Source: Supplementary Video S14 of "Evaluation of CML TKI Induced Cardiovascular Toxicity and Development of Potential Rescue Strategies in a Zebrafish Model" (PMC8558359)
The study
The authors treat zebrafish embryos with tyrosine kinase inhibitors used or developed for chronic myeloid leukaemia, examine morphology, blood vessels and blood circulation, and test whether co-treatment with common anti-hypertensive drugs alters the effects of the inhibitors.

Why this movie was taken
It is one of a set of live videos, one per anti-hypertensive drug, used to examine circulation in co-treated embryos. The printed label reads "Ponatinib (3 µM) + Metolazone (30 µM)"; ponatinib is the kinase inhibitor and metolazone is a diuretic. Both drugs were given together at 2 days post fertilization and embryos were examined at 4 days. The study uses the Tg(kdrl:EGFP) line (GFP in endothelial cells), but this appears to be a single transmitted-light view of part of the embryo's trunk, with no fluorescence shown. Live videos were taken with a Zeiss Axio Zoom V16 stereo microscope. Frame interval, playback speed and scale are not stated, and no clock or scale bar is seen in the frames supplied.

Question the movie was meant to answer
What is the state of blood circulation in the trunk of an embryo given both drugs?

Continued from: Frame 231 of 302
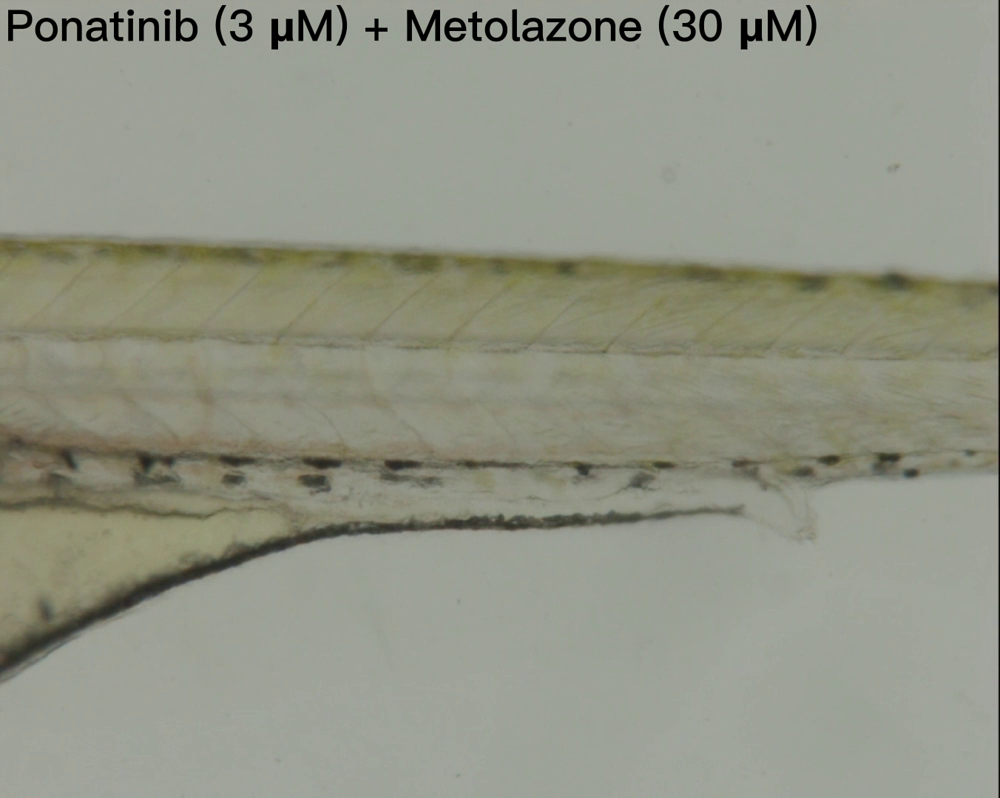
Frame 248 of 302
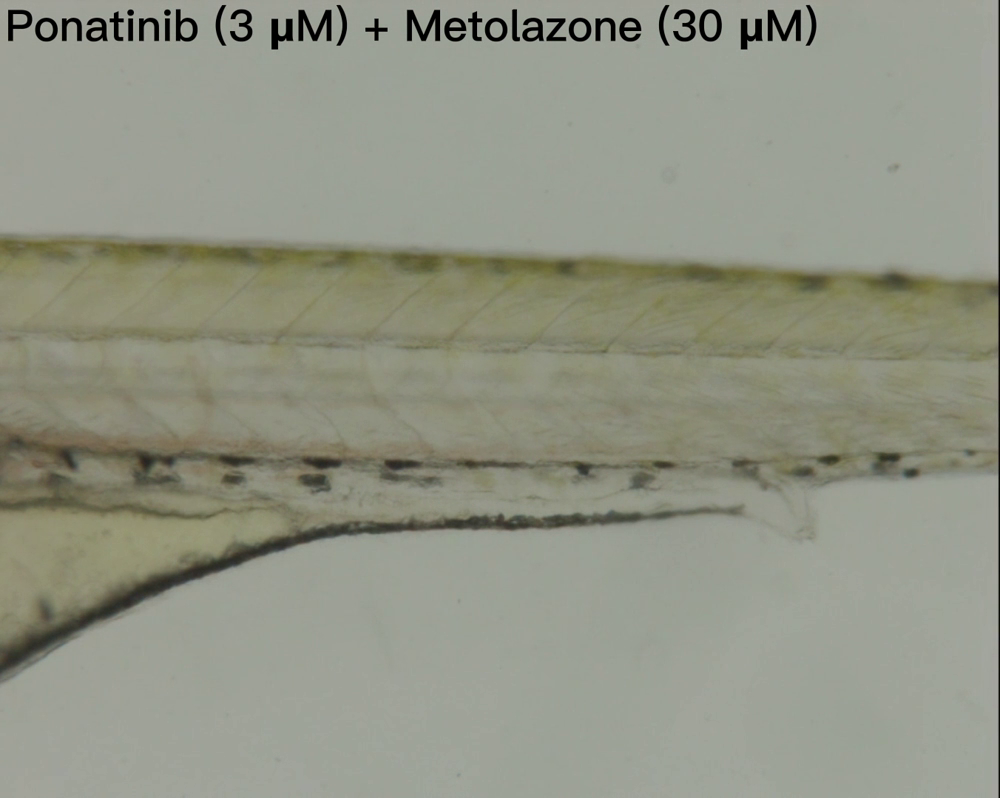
The cardinal vein's clumps move on headward by about one-thirtieth of a segment, while the intersegmental track above the yolk's tapering end, the aorta's path and the lower patches among the ventral melanophores show no followable movement. The pigment-edged gut fold near the vent starts to flatten, so the gut is slowly changing shape there.

The confinement of the blood bears on vessel integrity. Kinase inhibitors that weaken endothelial junctions or survival can let red cells escape, and stranded cells would form a diffuse or irregular stain in the surrounding tissue. Here the muscle and the clear tissue around the gut hold no obvious haemoglobin pool outside the vessel paths, so gross bleeding is not evident in this stretch. The endothelium is probably intact enough to retain cells, although plasma leak would be invisible without a tracer. Nearly stagnant blood in intact vessels points to a failure of driving force or of an upstream path rather than to leakage.

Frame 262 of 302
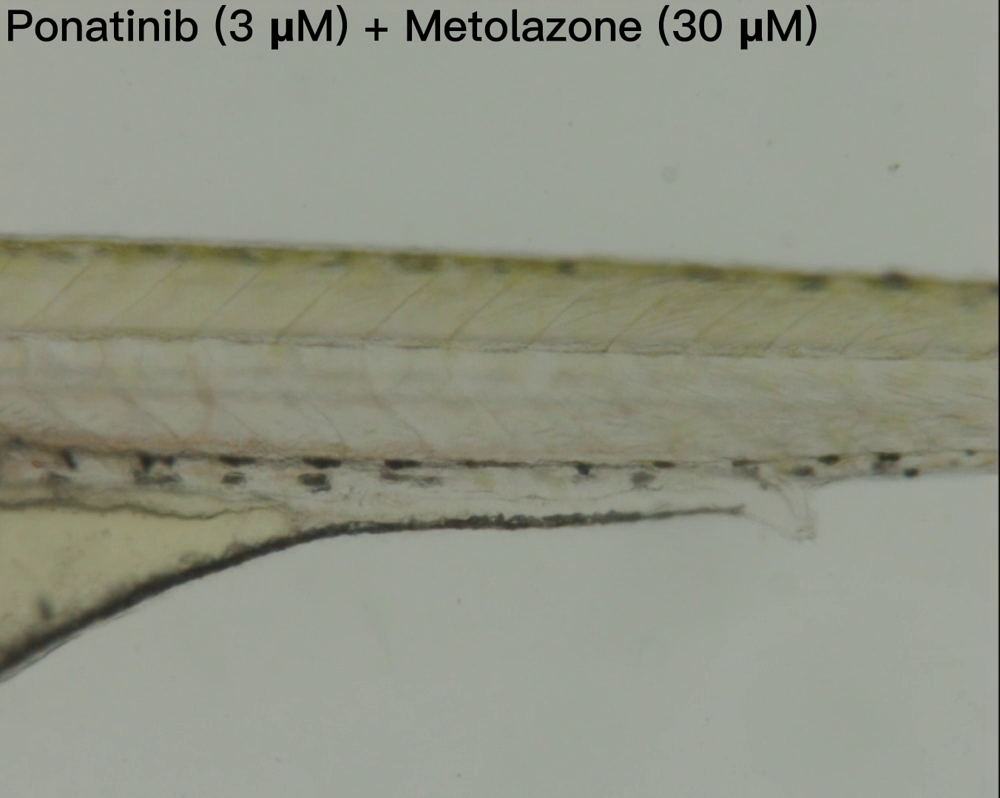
The cardinal vein again yields the only blood movement: its clumps creep a few hundredths of a segment headward. The clearest intersegmental track, above the yolk's tapering end, varies in strength within flicker and nothing travels up or down it. The gut's bulge into the yolk reaches its deepest point, roughly one-tenth of a segment below its starting level.

The unevenness between segments adds a limited clue. In healthy larvae at this age, most trunk intersegmental vessels are open and carry red cells, some as arteries from the aorta and others as veins draining to the cardinal vein. Here only a few hold a visible tint, which could mean that weak pressure or narrowed vessels under ponatinib let red cells enter only some branches. Focus and the sparse passage of single cells could produce the same pattern, so it cannot be taken as vessel loss, and any benefit from metolazone remains unproven.

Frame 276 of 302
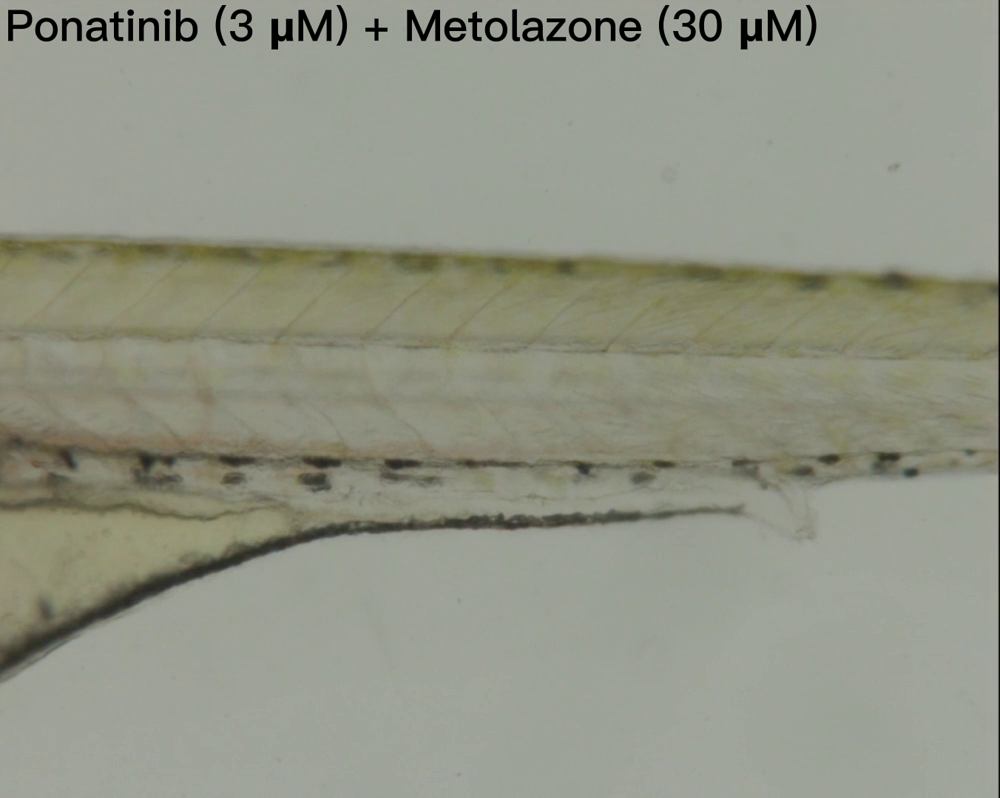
The most tailward of the clearly moving clumps creeps headward by about one twenty-fifth of a segment, along the vein from the foot of the intersegmental track. The track itself varies only within flicker.

The extent of that track adds a limited clue. Its tint runs from the cardinal vein up through the aortic level to the notochord's lower edge, with its darkest spot at the aortic level, and fades beside the notochord, so it cannot be followed into the dorsal muscle. A tint reaching the vein would suit an intersegmental vein holding cells that drain into the creeping column, but an artery overlapping at the aortic level is also possible, and without cells moving along it the two cannot be told apart. Red cells may occupy only the lower part, as weak pressure or a narrowed upper vessel would allow, but the pigmented dorsal tissue and limited focus could hide the rest. Any benefit from metolazone remains unproven.

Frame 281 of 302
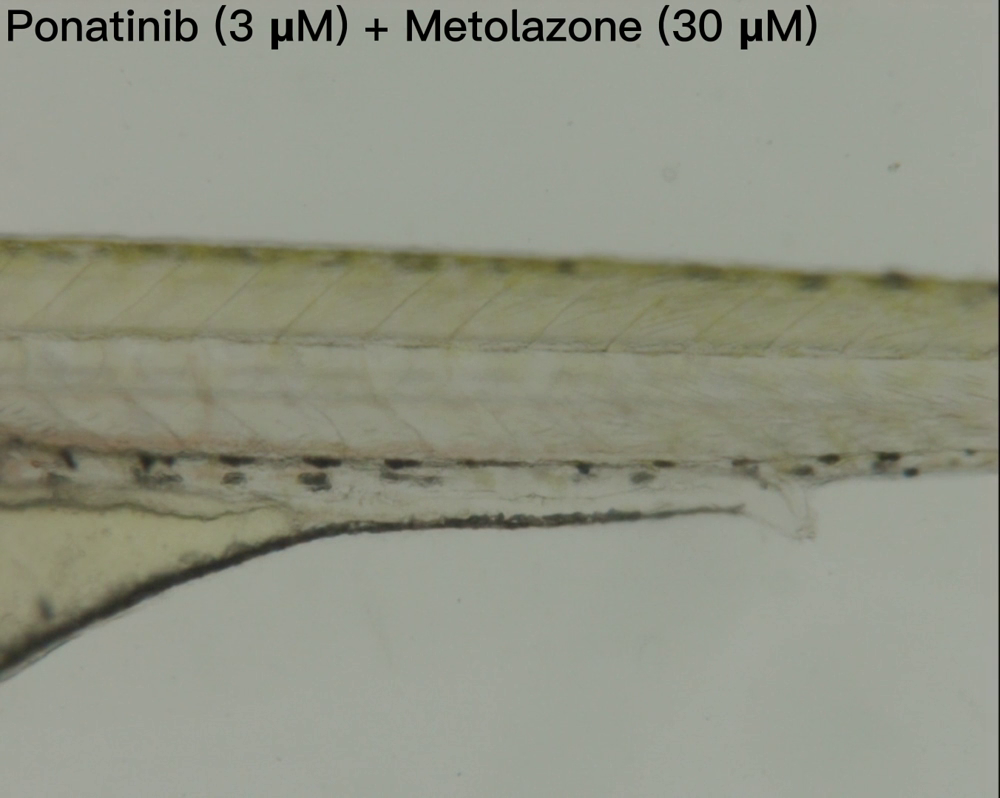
The trunk circulation shows no resolvable change in these few frames. Red cells keep their places in the cardinal vein above the ventral melanophores and in the intersegmental track above the yolk's tapering end; at the creeping rate seen earlier, clumps would shift by only about one-hundredth of a segment here, too little to see.

The retained tint does show that the embryo is not devoid of red cells, so an absence of cells to trace cannot explain the lack of brisk movement. A stream too fast to resolve is not a good explanation in the vein either, because individual clumps keep their shape from frame to frame. Nearly stagnant blood is the better reading, as expected if ponatinib has weakened the heart or blocked a vessel upstream, and metolazone has not restored normal flow.

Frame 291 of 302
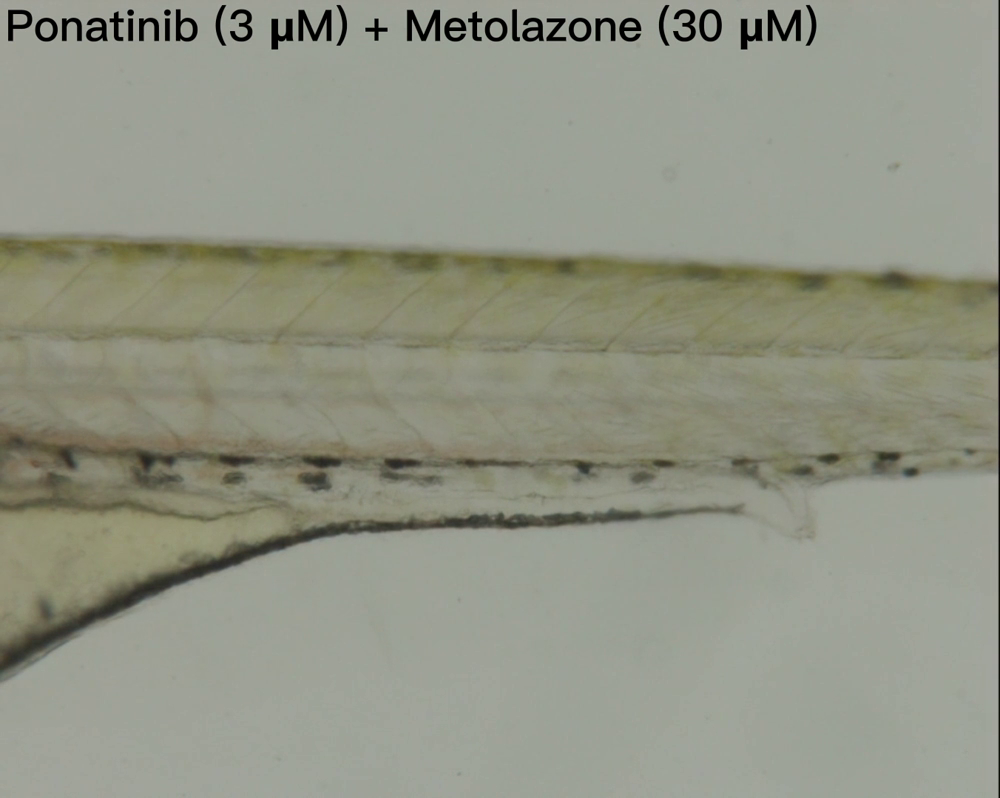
The trunk circulation shows no resolvable change in this short interval. Clumps stay recognisable in the cardinal vein with at most a trace of headward creep, and the intersegmental track above the yolk's tapering end and the lower patches among the ventral melanophores hold still. The blood is close to stagnant rather than streaming.

Metolazone's target suggests why its effect would not appear as an event here. In zebrafish, thiazide-sensitive sodium-chloride cotransporters work in skin ionocytes (PMC3750650) and in the distal pronephros, so blocking them would probably affect circulation indirectly, through salt balance and blood volume. After two days of exposure, any such shift should already be established, leaving only a difference in flow relative to untreated or ponatinib-only embryos. The sluggish vein gives no sign of a strong benefit, but one embryo cannot exclude a small one.

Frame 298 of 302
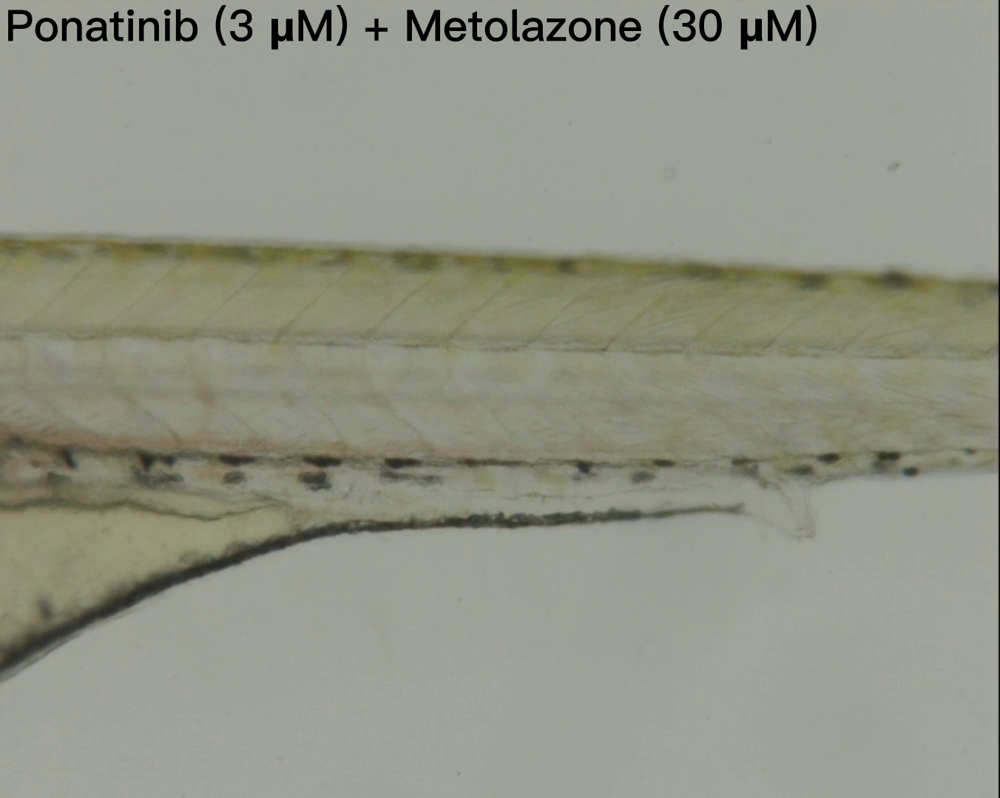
As the movie nears its end, the blood in the headward cardinal vein remains a near-stationary column of clumps, with about one-hundredth of a segment of movement at most. The intersegmental track above the yolk's tapering end and the patches in the gaps between the ventral melanophores only flicker.

Taken together, the intervals say more than any one alone. Clumps of red cells that could be followed earlier have crept headward by about half a muscle segment, whereas healthy venous blood covers several segments in a small fraction of the movie. In the same study's vehicle-treated embryo, the flow in both aorta and vein is plain by comparison. Circulation here is therefore nearly, but not completely, stalled, which ponatinib could cause by impairing the heart or endothelium. The intact trunk shows that tissue survived co-treatment, but there is no evidence that metolazone preserved or restored normal circulation.

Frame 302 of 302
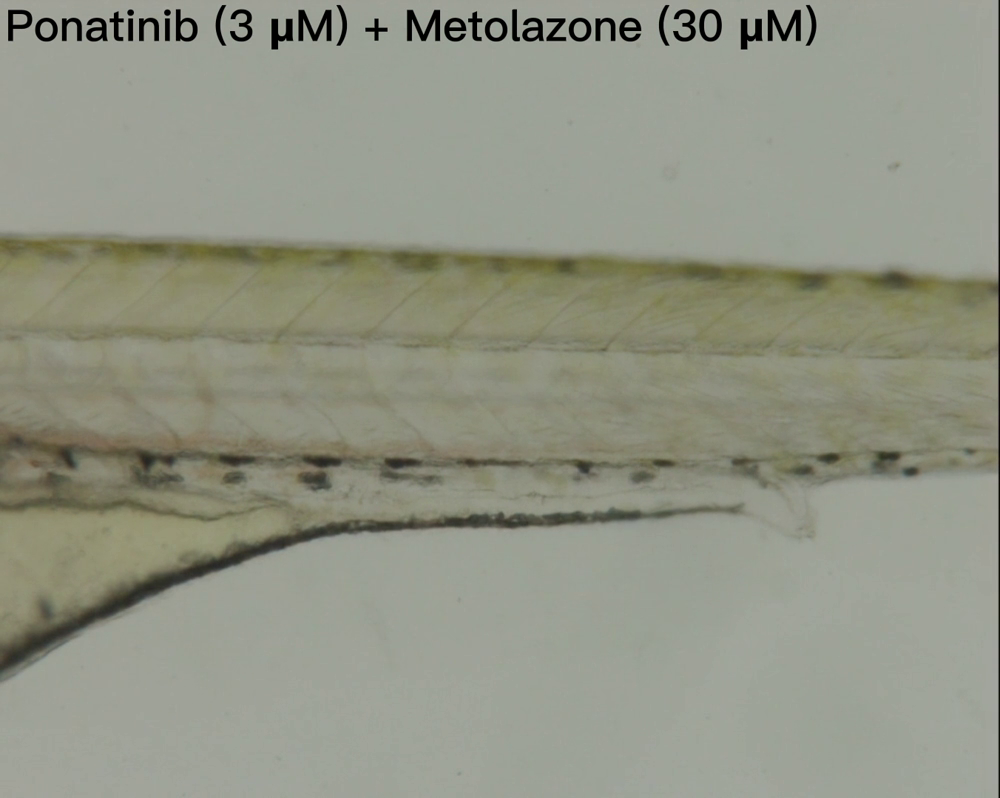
The movie ends with the trunk blood almost at rest. Over these last few frames no clump shifts resolvably in the cardinal vein, none can be followed in the aorta's path or the intersegmental track above the yolk's tapering end, and the gut and vent also hold still. The track softens slightly along with the surrounding muscle detail, so this is not blood draining away.

The trunk of this co-treated embryo is structurally intact and retains red cells, mainly in the cardinal vein. Across the movie those cells crept headward, the normal venous direction, by only about half a segment, so the circulation is severely slowed rather than absent. Ponatinib, acting on the heart or endothelium, is the likely cause, but neither is seen here. One embryo cannot assign benefit or harm to metolazone, though it clearly did not restore normal flow.

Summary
In a zebrafish embryo at 4 days, the heart drives blood tailward through the dorsal aorta beneath the notochord. Some rises through intersegmental vessels, and the lower-lying cardinal vein, just above the ventral melanophores, returns it headward. Red cells trace this flow because haemoglobin makes them visible. Ponatinib could weaken flow by blocking VEGF receptors and other kinases used by the endothelium and heart; elsewhere it slowed zebrafish blood and at higher dose stopped it (PMC9570146). Metolazone would act indirectly, through salt and fluid balance.

From frame 1 to 302 (real time unknown), the trunk stayed straight and regularly segmented, with no obvious bleeding or gross swelling in view. Red cells lay mainly in the headward cardinal vein, with a faint trace along the aorta and in one clear intersegmental track. Clumps in the vein crept headward, in the normal venous direction, by about half a muscle segment over the movie. No movement was found in the aorta or the intersegmental track. Separately, the gut wall bulged slowly into the yolk near the yolk's tapering end, mainly between frames 175 and 265.

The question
Circulation is nearly stalled. Successive positions of the same clumps between about frames 18 and 276 show a slow, smooth creep with no visible pulse; I am confident of the creep and its direction in the vein. In the same study's vehicle-treated and azilsartan co-treated embryos, venous blood moves tens of times faster per frame (about 25 times in the latter), if filming rate and magnification match. Faint contrast could still hide sparse cells in the aorta, so its complete stasis is not proven. The movie cannot show whether metolazone helped, harmed or did nothing. The study's ponatinib-only embryo shows no followable flow, but its vein has poor contrast, and a trace of creep in one embryo is not rescue. Metolazone clearly did not restore normal flow here.

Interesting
1. The creeping column begins close to where the intersegmental track meets the vein, while blood tailward of that junction is almost still. The track may be an intersegmental vein feeding the column, or the tailward vein may simply hold too few cells to follow. Confidence is low. kdrl:EGFP with a red-cell reporter such as gata1:dsRed, filmed long enough to see slow drift, would separate these.

2. The gut keeps moving while the blood barely does: its lower wall dips about one-tenth of a segment into the yolk, with the deepest point shifting tailward, and a fold near the vent deepens around frames 65–90 and flattens around 240–260. A slow gut contraction is probable; passive shifting of the yolk is possible. Confidence in the movement is high, in the cause moderate. Smooth-muscle calcium imaging would test it.

3. The trunk looks intact although blood is nearly stagnant. Skin diffusion of oxygen could mask circulatory failure, since embryos survive days without circulation (PMC7554775); I am confident of the intact shape, but not of the cause. Paired heart-rate, aortic-flow and hypoxia-reporter measurements, with cell-death staining and single-drug controls, would show whether hidden stress exists.

